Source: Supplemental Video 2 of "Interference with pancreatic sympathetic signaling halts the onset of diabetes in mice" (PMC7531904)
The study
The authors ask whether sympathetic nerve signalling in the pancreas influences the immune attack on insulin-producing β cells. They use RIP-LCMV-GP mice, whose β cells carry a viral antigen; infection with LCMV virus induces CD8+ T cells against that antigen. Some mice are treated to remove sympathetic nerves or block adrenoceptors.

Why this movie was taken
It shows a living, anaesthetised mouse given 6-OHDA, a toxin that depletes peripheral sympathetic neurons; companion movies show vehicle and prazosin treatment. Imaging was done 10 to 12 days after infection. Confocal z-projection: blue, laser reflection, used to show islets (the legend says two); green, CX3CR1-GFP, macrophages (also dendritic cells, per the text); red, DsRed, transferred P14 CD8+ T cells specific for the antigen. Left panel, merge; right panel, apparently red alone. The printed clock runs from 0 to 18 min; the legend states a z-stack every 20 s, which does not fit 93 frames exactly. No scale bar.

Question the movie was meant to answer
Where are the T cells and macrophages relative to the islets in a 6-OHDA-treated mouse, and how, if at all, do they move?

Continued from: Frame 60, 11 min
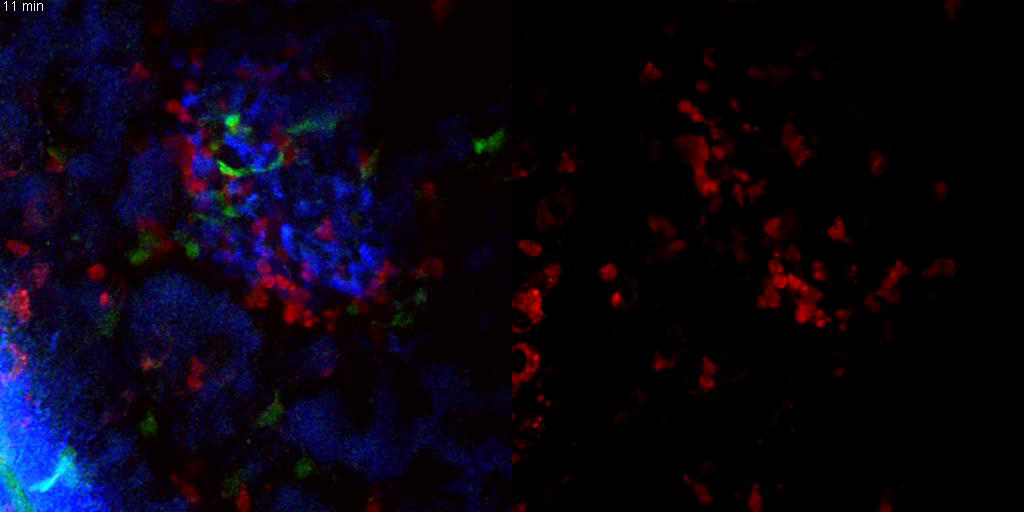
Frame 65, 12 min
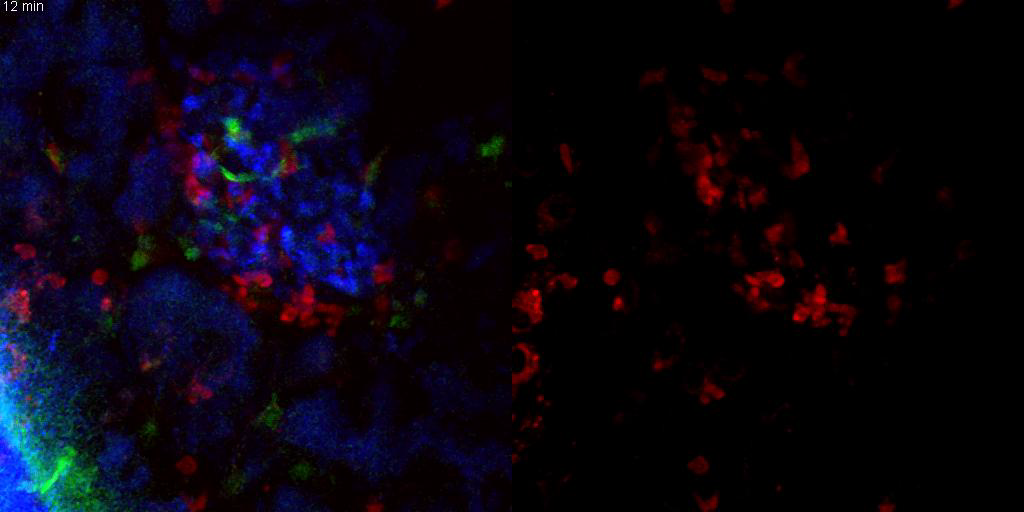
P14 T cells continue independent protrusion-contraction cycles, and some advance while doing so. Inside the exocrine lobule, the waisted T cell's lobes rejoin into a triangular body, which shortens and then branches while moving about one and a half cell diameters farther from the islet within a minute. That outcome argues against division or two separating cells and favours one cell squeezing between acini, with myosin contraction probably pulling its parts together. Within the islet, DsRed signal lies along the end of the long CX3CR1-GFP process throughout, so the overlap there has lasted more than a minute.

The upper of the two round T cells beyond the islet corner flattens into an oval and rounds again with little displacement, so it is held in place but still reshapes. On its outer side, a dim T cell brightens, elongates and inches toward it, too slightly to show attraction.

Along the lower margin, the packed chain opens into two groups, one overlapping the islet edge and one branching outside. Septal DsRed signal fades, from departure or lost focus. CX3CR1-GFP bodies stay anchored; the sudden diffuse GFP haze at the tissue edge is probably a depth or reflection effect, not recruitment.

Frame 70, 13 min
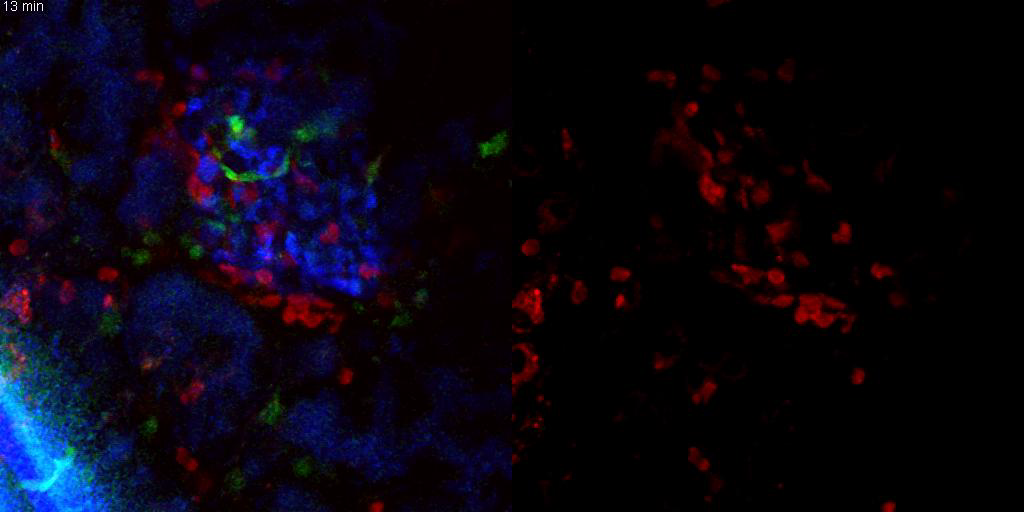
P14 T cells make short crawls at and within the islet outline while reshaping elsewhere. One that overlapped the end of the long CX3CR1-GFP process elongates and shifts away across the islet, ending about two minutes of overlap. The GFP process then spans the place it left, which fits an antigen-sampling visit, though contact is unproven and the process may have been hidden rather than extending. At the islet's far corner, another T cell moves inward to overlap the edge, against the slight tissue drift, trailing a thin tail.

Along the septum beside the neighbouring lobule, T cells stretch into parallel streaks, probably guided by confining stroma. The lobule's branched T cell contracts into an oblique body, while a rounded T cell deeper in the exocrine tissue pinches into two lobes, either by squeezing or overlap. Below the margin, a small spot grows into a whole T cell almost in place, probably rising from another depth.

The two round T cells stay near their positions. The diffuse GFP haze clears abruptly, supporting an optical origin.

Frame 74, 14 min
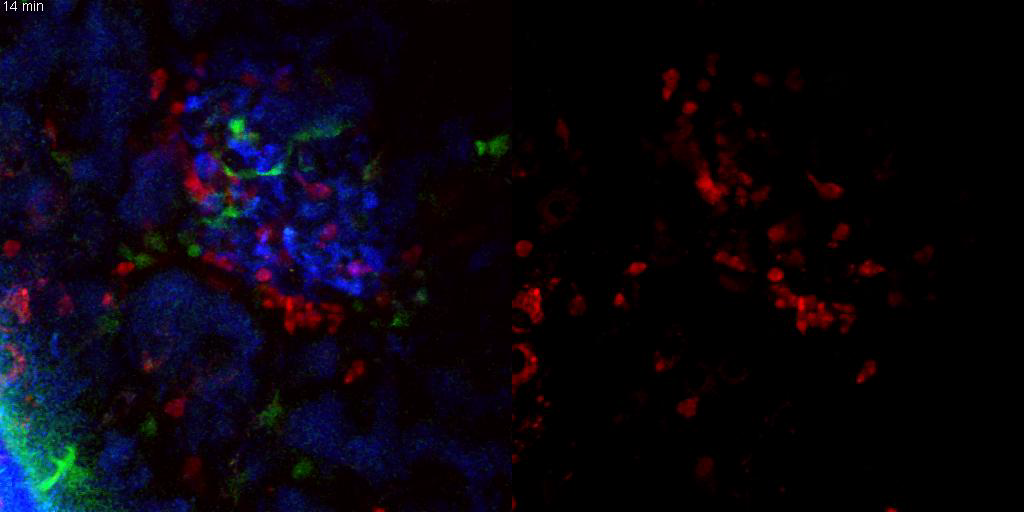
P14 T cells now crawl toward CX3CR1-GFP cells from two sides. The upper of the two round T cells beyond the islet corner ends its long pause: it stretches, moves slowly at first and then faster toward a septal GFP cell, against the tissue drift. Its earlier immobility was therefore a reversible hold, not loss of motility. Inside the exocrine lobule, the oblique T cell moves steadily down toward another GFP cell, rounding as it nears. Chemokines could guide both, but stroma or chance would look similar, and neither contact is proven.

The pinched T cell deeper in the exocrine tissue becomes one body before fading, favouring squeezing over overlap. Within the islet, the T cell that left the long GFP process moves a little farther, trailing a thin tail, probably a uropod, so it has not arrested. The upper-tip cell rounds, then lengthens in a new direction.

The lower round T cell and the GFP cell bodies stay put.

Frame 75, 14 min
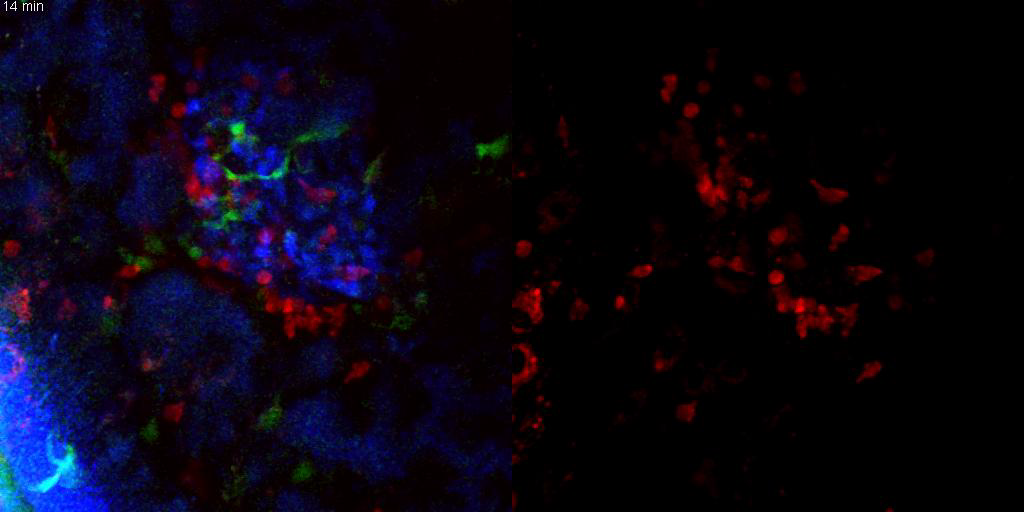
The upper of the two round T cells completes its approach: it draws out and edges forward until its leading end overlaps the septal CX3CR1-GFP cell, which barely moves. P14 T cells could sample peptide-MHC on such a cell, and the next question is whether this one stays, as in antigen-dependent arrest, or leaves like earlier visitors. The projection still cannot prove touch.

The T cell in the exocrine lobule moves less than it did and takes an angular shape short of its GFP neighbour. This step lasts only about 12 s, so it cannot tell a pause from the end of the approach.

At the islet's far corner, a T cell overlapping the edge stretches into a spindle, while the one near the long GFP process keeps its tail with little travel. Below the margin, the outlying T cell lengthens obliquely, probably renewing protrusion. A deeper exocrine T cell fades and GFP processes sharpen as edge reflection surges, probably a depth shift.

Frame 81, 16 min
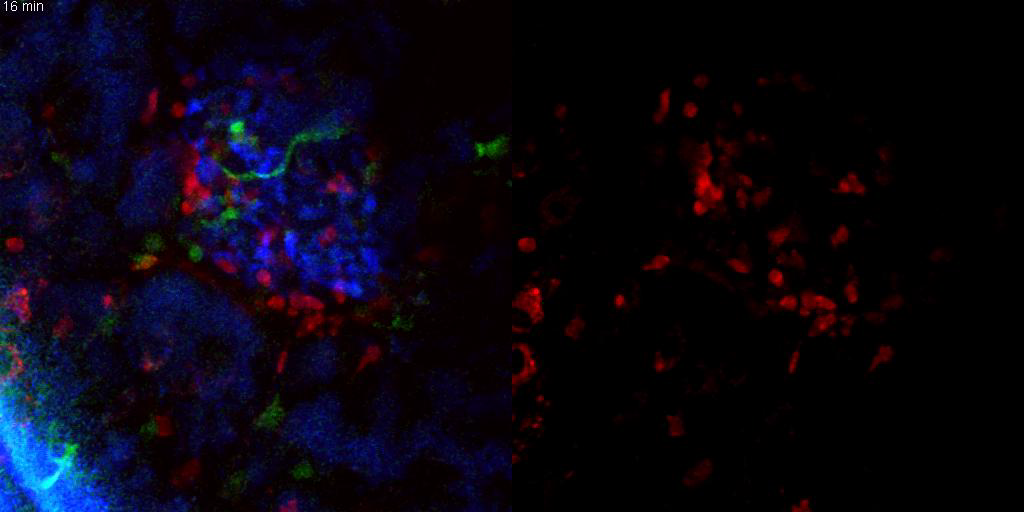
The approaching P14 T cell stays with the septal CX3CR1-GFP cell: it rounds, stretches and overlaps it more fully, ending as a spindle within its outline. That answers my question only for this interval. An antigen-dependent hold is possible, but continued reshaping also fits crawling past at another depth. Inside the exocrine lobule, the slowed T cell branches, extends obliquely toward its GFP neighbour and ends almost alongside it, so it had only paused; both GFP bodies hardly move.

Below the islet, a T cell draws out of the marginal group and leaves as a thin rod through the same gap between lobules that a T cell took around 5 min. Two departures along one line favour a shared stromal or vascular route. Within the islet outline, the tailed T cell moves farther from the long GFP process, rounds up, then branches, probably a pause to test directions. Lower in the islet, another T cell keeps branching on one spot without travelling. The upper-tip cell lengthens and slides down the flank. The far-corner spindle disappears, either into the marginal streaks or out of depth. The lower round T cell stays put.

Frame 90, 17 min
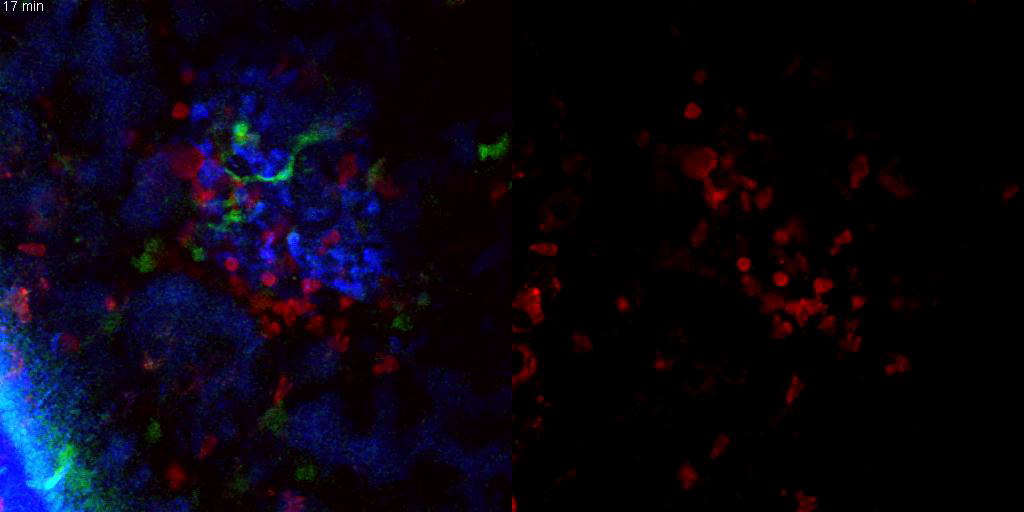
Both P14 visits to CX3CR1-GFP cells end in this interval, and a new one may begin. The septal T cell slips off its GFP neighbour at once, stretches beside it along the septum toward the islet side, then fades from view, while the GFP cell stays. This favours transient sampling, or passing at another depth, over antigen-dependent arrest. In the exocrine tissue, the T cell that had drawn alongside its GFP neighbour also pulls away, heading deeper. A second T cell appears to pass it in the opposite direction, though their closeness makes identities uncertain. Such opposed paths argue against one dominant attractant there.

Below the margin, the rod that left the crowd continues outward and reaches the same anchored GFP cell that an earlier T cell visited at 7 min. In another diabetes model, T cells in exocrine tissue move along blood vessels and matrix fibres (PMC5990596); such a track could bring both here, with or without attraction to the GFP cell. A distant round T cell elongates and shifts toward the islet, while the upper-tip cell leaves the border, rounds up and fades over the exocrine side.

The lower-margin group packs closely again, and the flank streak partly condenses into a blurred, oversized body, more likely overlapping or defocused T cells than one swollen cell. The lower round T cell remains held.

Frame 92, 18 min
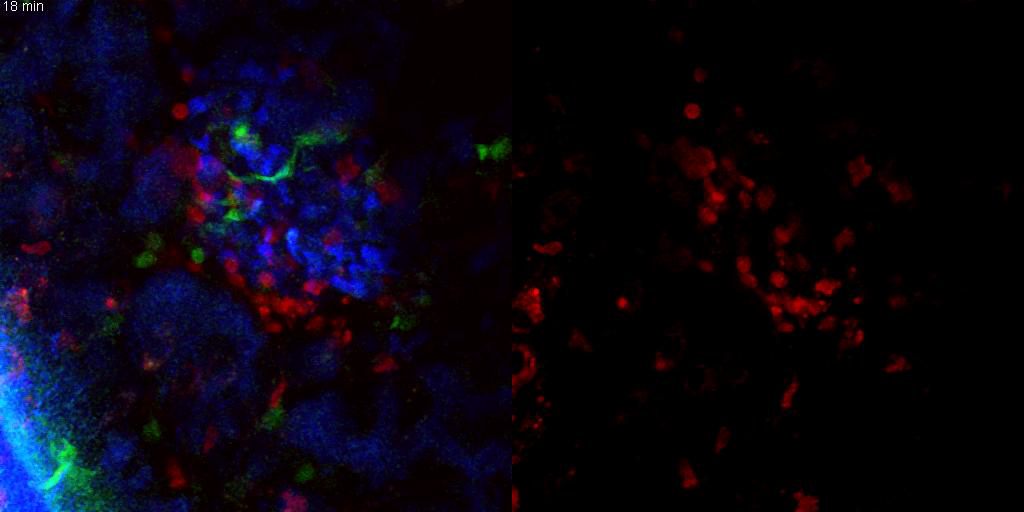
P14 T cells keep probing the islet edge, and the visit that may have begun below the margin continues. The rod that left the crowd stays beside its anchored CX3CR1-GFP neighbour, still elongated and overlapping its process, but so short a stay cannot distinguish sampling from arrest. At the islet's lower corner, a T cell stretches into a rod along the border, then shortens into a compact body, a quick protrusion-contraction cycle. DsRed signal also sharpens beneath the round GFP cell, probably another T cell, although the GFP cell sharpens as well, so focus may contribute.

Within the islet outline, one T cell branches in place, while another holds the spot it has kept for about ten minutes and a round one near the lower edge has held for about six. Such holds fit antigen-dependent arrest, though nothing here reports recognition. A round T cell at the upper border also stays still, so pausing and probing coexist. The oversized flank body becomes lobed, favouring overlapping cells.

The small round DsRed body beside its GFP neighbour has not moved relative to the tissue at any point. It is smaller than the tracked T cells and reflects light where they do not, so it may be a dying cell or debris rather than an arrested T cell. P14 cells therefore remain motile in this 6-OHDA-treated mouse; whether denervation altered that motility cannot be read from this movie alone.

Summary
P14 CD8+ T cells can recognise the LCMV glycoprotein peptide that β cells present on MHC class I. At 0 min they already crowd one islet flank and its lower margin, with others scattered in exocrine tissue, so the movie shows established infiltration, not arrival. The T cells alternate between stretching, rounding and branching, probably through actin protrusion and myosin contraction. Some travel far: one leaves the margin at about 5 min, overlaps one CX3CR1-GFP cell at 7 min and a second at 9–10 min, then nears the field edge by about 11 min; another crosses the neighbouring lobule from 8 to 16 min, roughly one cell diameter per minute. Others stop: one T cell within the islet outline keeps its place from about 8 min to the end while changing shape. Marginal groups repeatedly pack and loosen without a lasting collective arrest. CX3CR1-GFP macrophages or dendritic cells stay anchored, with long processes inside the islet and mostly rounder bodies outside; one compact GFP cell appears for a single time point before 1 min, probably a passing blood monocyte. T cells overlap the anchored cells for about one to four minutes and usually leave, which fits antigen sampling. β-cell killing, peptide recognition and nerve loss are not visible here.

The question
The movie answers this partly. P14 T cells concentrate at the islet flank, lower margin and septum, overlap the islet interior, and also patrol exocrine tissue. Many crawl or reshape in differing directions, while a few hold position for six to ten minutes, two of them within the islet outline. CX3CR1-GFP cells occupy both compartments and barely travel; some processes bend or change length. True islet entry and contact remain unproven in a projection, and focal shifts make some cells appear or vanish. Only one islet is obvious, although the legend says two; the vehicle movie shows two clearly. In that vehicle field both islets are packed with DsRed and CX3CR1-GFP cells, and tracked T cells shift only about a tenth of a cell diameter per minute, against about a quarter here. Crowding, depth, sampling interval and the particular mouse differ too, so one field per treatment cannot show an effect of 6-OHDA.

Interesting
1. T cells reuse routes. Two leave the margin about ten minutes apart through the same gap between lobules and reach the same CX3CR1-GFP cell (7 and 17 min), and others stretch along the septum. In another diabetes model, T cells in exocrine tissue follow vessels and matrix fibres, while CD8+ T cells in islets are confined (PMC5990596). I am confident of the shared path, but not of its cause. Labelling vessels, laminin and collagen, then tracking cells in 3D, would test it.

2. Holds differ in kind. A T cell inside the islet outline branches in place for about ten minutes, and a round one held for about thirteen minutes beyond the islet corner and then crawled to a GFP cell, so immobility can be reversible. The small round body beside another GFP cell never moves, is smaller than other T cells and reflects light, so it may be debris. My confidence is high for the holds and low for antigen as their cause. Calcium or Nur77 reporters, MHC class I blockade and co-transferred T cells of irrelevant specificity would help.

3. CX3CR1-GFP cells look elongated inside the islet but rounder outside, suggesting different niches or cell types. I am moderately sure of the shape difference, but few cells are visible and projection can hide processes. High-resolution 3D imaging with F4/80 and CD11c staining, including uninfected islets, could identify the cells and show whether infection changes their shape.

